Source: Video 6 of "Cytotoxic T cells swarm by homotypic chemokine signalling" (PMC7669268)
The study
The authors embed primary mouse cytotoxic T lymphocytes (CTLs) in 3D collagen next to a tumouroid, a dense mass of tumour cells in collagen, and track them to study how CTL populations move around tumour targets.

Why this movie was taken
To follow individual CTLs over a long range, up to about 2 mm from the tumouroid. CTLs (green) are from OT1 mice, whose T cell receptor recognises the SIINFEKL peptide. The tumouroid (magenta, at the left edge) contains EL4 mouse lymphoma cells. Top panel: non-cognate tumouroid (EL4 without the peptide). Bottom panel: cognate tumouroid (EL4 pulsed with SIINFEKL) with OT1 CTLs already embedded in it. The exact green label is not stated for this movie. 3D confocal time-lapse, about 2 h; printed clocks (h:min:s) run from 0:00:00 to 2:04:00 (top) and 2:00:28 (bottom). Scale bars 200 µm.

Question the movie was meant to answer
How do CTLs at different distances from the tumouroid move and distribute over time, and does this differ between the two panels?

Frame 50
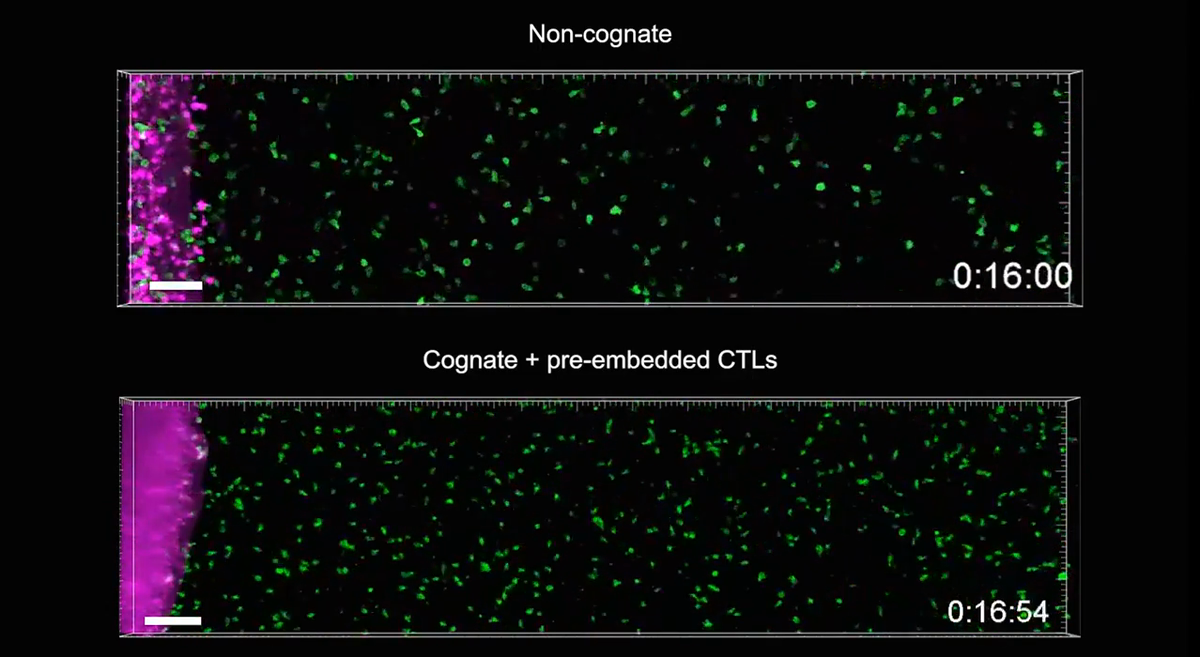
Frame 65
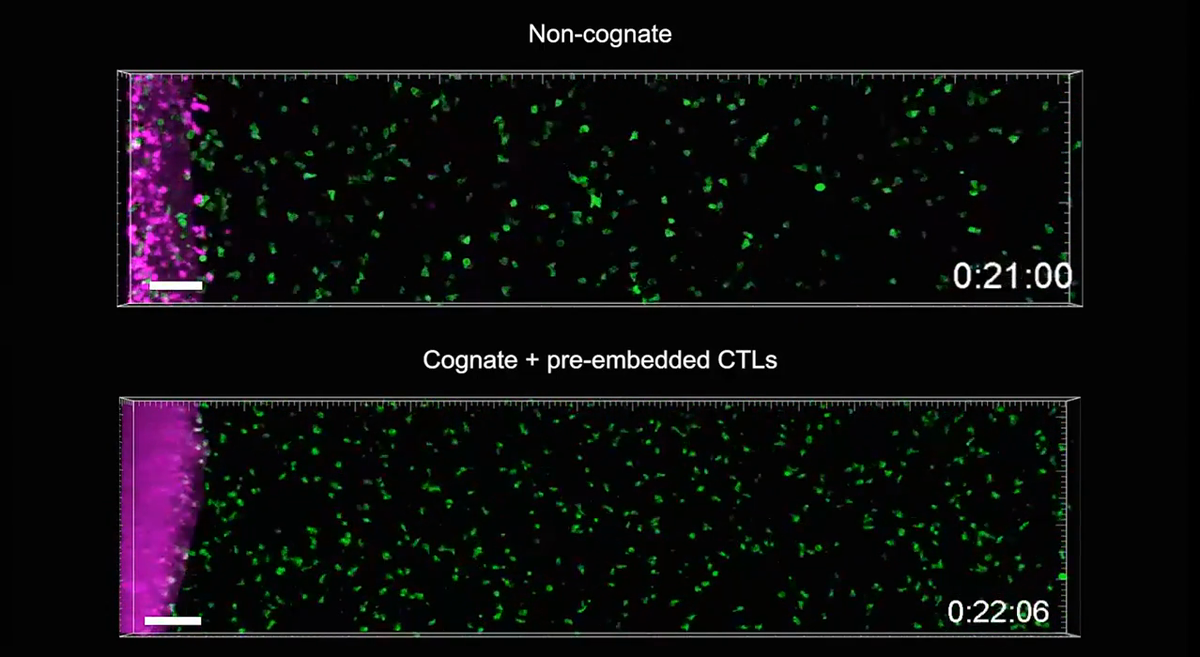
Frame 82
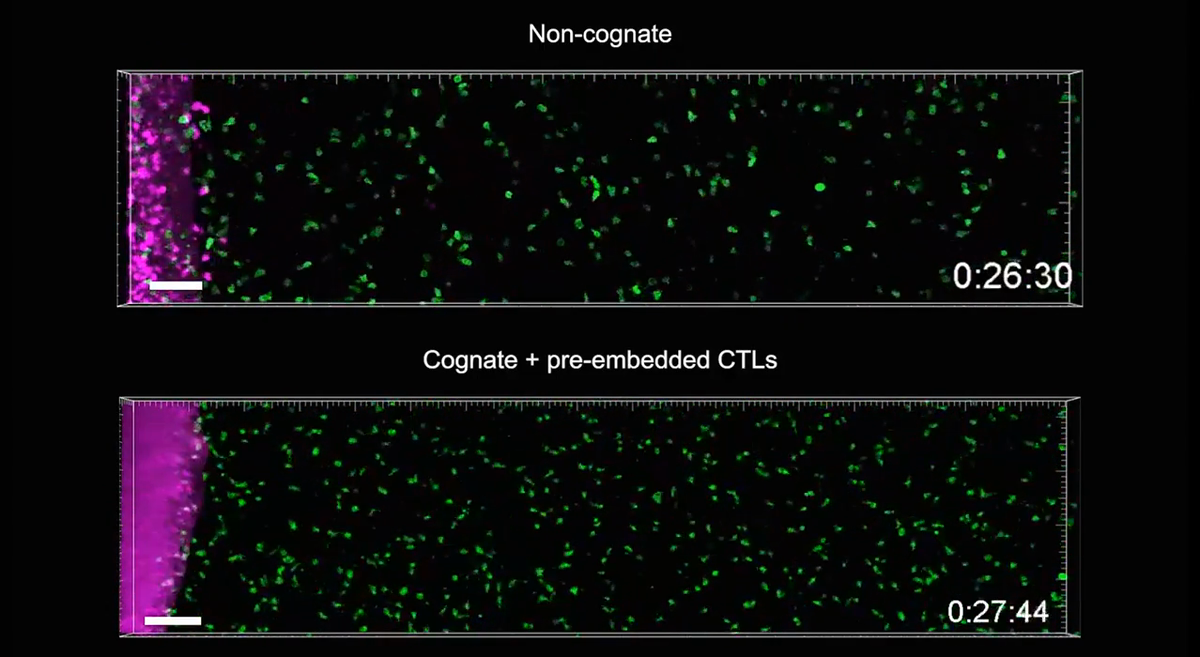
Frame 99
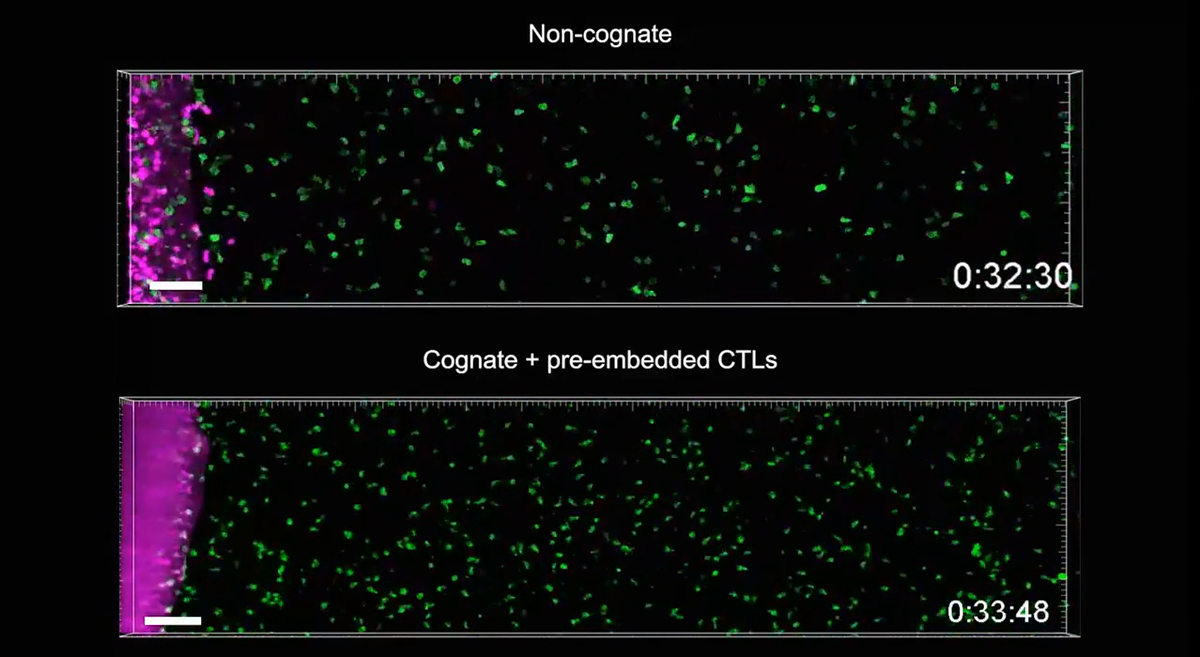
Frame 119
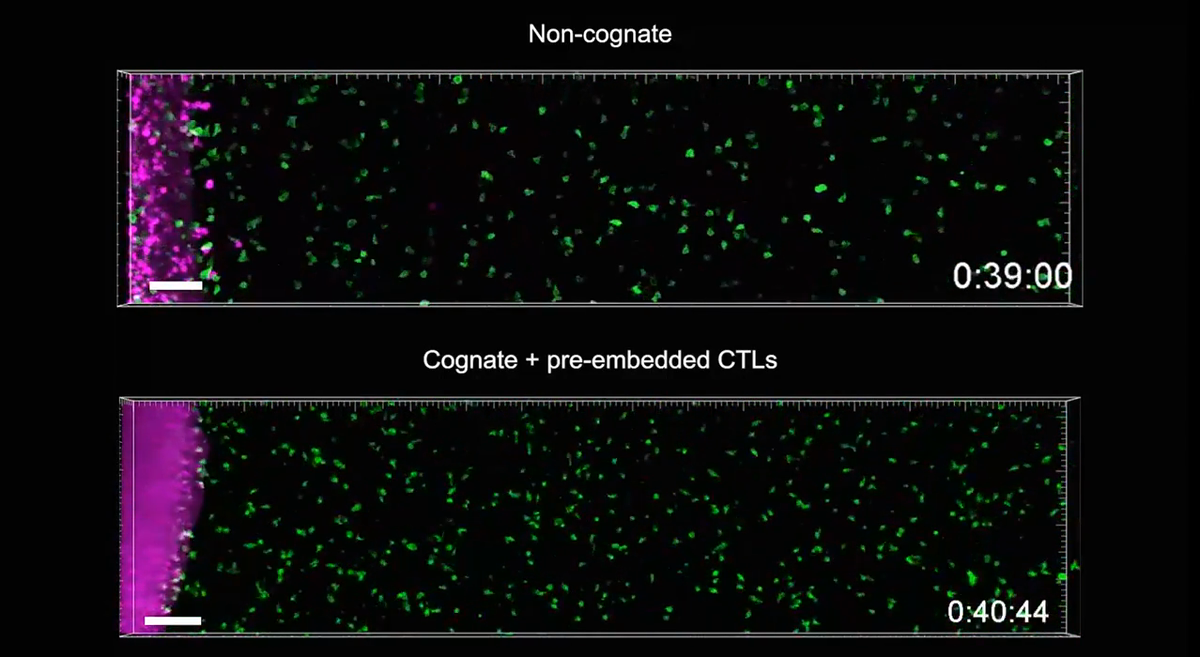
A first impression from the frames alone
CTLs behind the wave lose direction and slow down, although they lie nearest the source. The notes report a weakening bias within 400 µm by 17 min, nearly none by 28 min, and CTLs within about 1 mm crawling at roughly half their early speed by 73 min. Non-cognate CTLs do not slow as much. A steady attractant source should keep the nearest cells directed. Possible causes, all inferred, are receptor desensitisation, a flattened or saturated gradient, a pulse-like source, or activation of CTLs by cytokines from the tumour. Slowing as well as loss of direction suggests a changed cell state and not only a lost gradient. In swarming systems such a refractory wake would limit over-recruitment.

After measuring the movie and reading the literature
Killer T cells near tumour lose direction, slow
In one gel with a recognised tumour, killer T cells near it first headed towards it, lost most of that direction within about half an hour, and by two hours moved at about half their early speed, which was not seen in the one gel with an unrecognised tumour.

Two limits first. This is one cognate and one non-cognate gel. And the test that a 'refractory wake' needs, slowing that follows passage of the front, did not support it. Receptor state, matched controls and repeat long-range gels are not available in the movies.

The first reader saw cells in the cognate gel lose direction and slow behind an outgoing wave. Both are in the pixels. I tracked both panels at their true acquisition times. In both bins within 400 µm of the border (printed bar), inward bias starts at 0.42-0.45 and is near zero at 30-40 min, while the bias peak travels outwards. The loss is not total: some bias returns at 70-80 min. The non-cognate gel shows no wave.

All 10 of 10 cognate distance bins end slower than they began; the four within 800 µm fall to 0.42-0.51. In the non-cognate gel 5 of 10 bins are slower, the worst at 0.77. Pooled ratios are 0.53, 0.76 and 0.85 with distance, against 1.00-1.04. Movement parallel to the border falls too, so this is not simply the end of the inward run. Dimming does not reproduce it. A tracking-free measure broadly agrees, but the nearest non-cognate bin also drifts the same way.

Video 5, a separate near-field cognate recording, slows from 7.3 to 5.0 µm/min in an hour. Both halves slow equally, it has no control, and its rendering brightens, so it supports slowing but not its grading by distance.

Hence the interpretation is only partly supported. Slowing accompanies loss of direction, so a changed cell state is plausible. But clock time and distance carry the effect, time since the front adds nothing measurable, far cells slow a little, and individual cells were not shown to slow. Ageing or light damage in this gel could supply part.

The source paper already reports and plots the loss of direction (Fig 3E), models it with a desensitisation threshold, and suggests excess ligand or CCR5 internalisation. I did not find the slowing in the passages and figures I opened; speeds are averages, with cognate faster. Its CCL3 capture still slopes near the border at 2-3 h, mildly against a vanished gradient.

The printed bar disagrees up to twofold with the paper's stated range, so only ratios are firm.

Verdict: real, half published. What remains is a slowing in all directions seen in one gel. Plotting speed against time and distance in the authors' three experiments, and in gBT1 or CCR5-deficient responders, would decide it.

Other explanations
1) Two separate effects: published desensitisation or gradient flattening for direction, and ageing, light damage or medium depletion in this gel for speed (30%). FOR: 10 of 10 cognate bins slow, even far; green fades only in this gel; interval and cell density differ between gels; no front-linked term; both halves of Video 5 slow equally. AGAINST: near loss is about three times the far loss.
2) Antigen stop signal: SIINFEKL shed from pulsed EL4 presented between OT1 cells (10%). FOR: pausing roughly doubles near the border. AGAINST: no direct evidence; gBT1 responders would separate it, but the paper gives only their direction.
3) Change of population: fast cells enter the tumouroid, slow or dying cells stay (10%). FOR: within-track slowing not shown. AGAINST: counts are stable, and moving cells slow from about 13 to 8-10 µm/min, a figure that includes loss of directed runs.
4) Crowding (3%): -0.18 µm/min per neighbour [-0.34,0.00]; counts nearly constant.
5) Dimming or tracking artefact (2%): not reproduced by dimming; autocorrelation broadly agrees, with the non-cognate near bin as an exception.

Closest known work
Nearest: PMC7669268 (source, opened): same loss of direction, same experiment, same desensitisation idea. What is left as possibly new is only the slowing in all directions, graded by distance, in one gel.
PMC6856356 (opened): zebrafish neutrophils at wounds; Cxcr1 is desensitised and internalised, limiting clustering. Same self-limiting logic; different cell and receptor, and receptor trafficking was measured there.
PMC9913970 (opened): CTL arrest in tumours and spheroids tied to antigen contact and IL-18R; here slowing extends into collagen beyond the tumour.
Not opened, abstract or opening only: PMC5520949 (IFN-gamma raises CTL motility, opposite sign), PMC4560160 (chemokine down-modulation of CCR5 in T cells), PMC12807514 (GRK2 limits CCL21-induced T cell migration). A GRK2 neutrophil-swarm paper is recalled, was not found, and is not used.

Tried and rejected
Slowing as a by-product of lost inward runs: rejected, border-parallel motion also falls. Fading: not reproduced by dimming. Repeated frames: removed with the clock; the non-cognate panel shares the encoding. One region driving it: halves agree. Slowing locked to front passage: tested, not supported. Same-cell slowing: inconclusive. Straightness ratio: discarded, it contains impossible values above 1 in both gels. A near-far speed difference inside Video 5: not found. Video 2: about 4 min per frame at low magnification, not tracked.

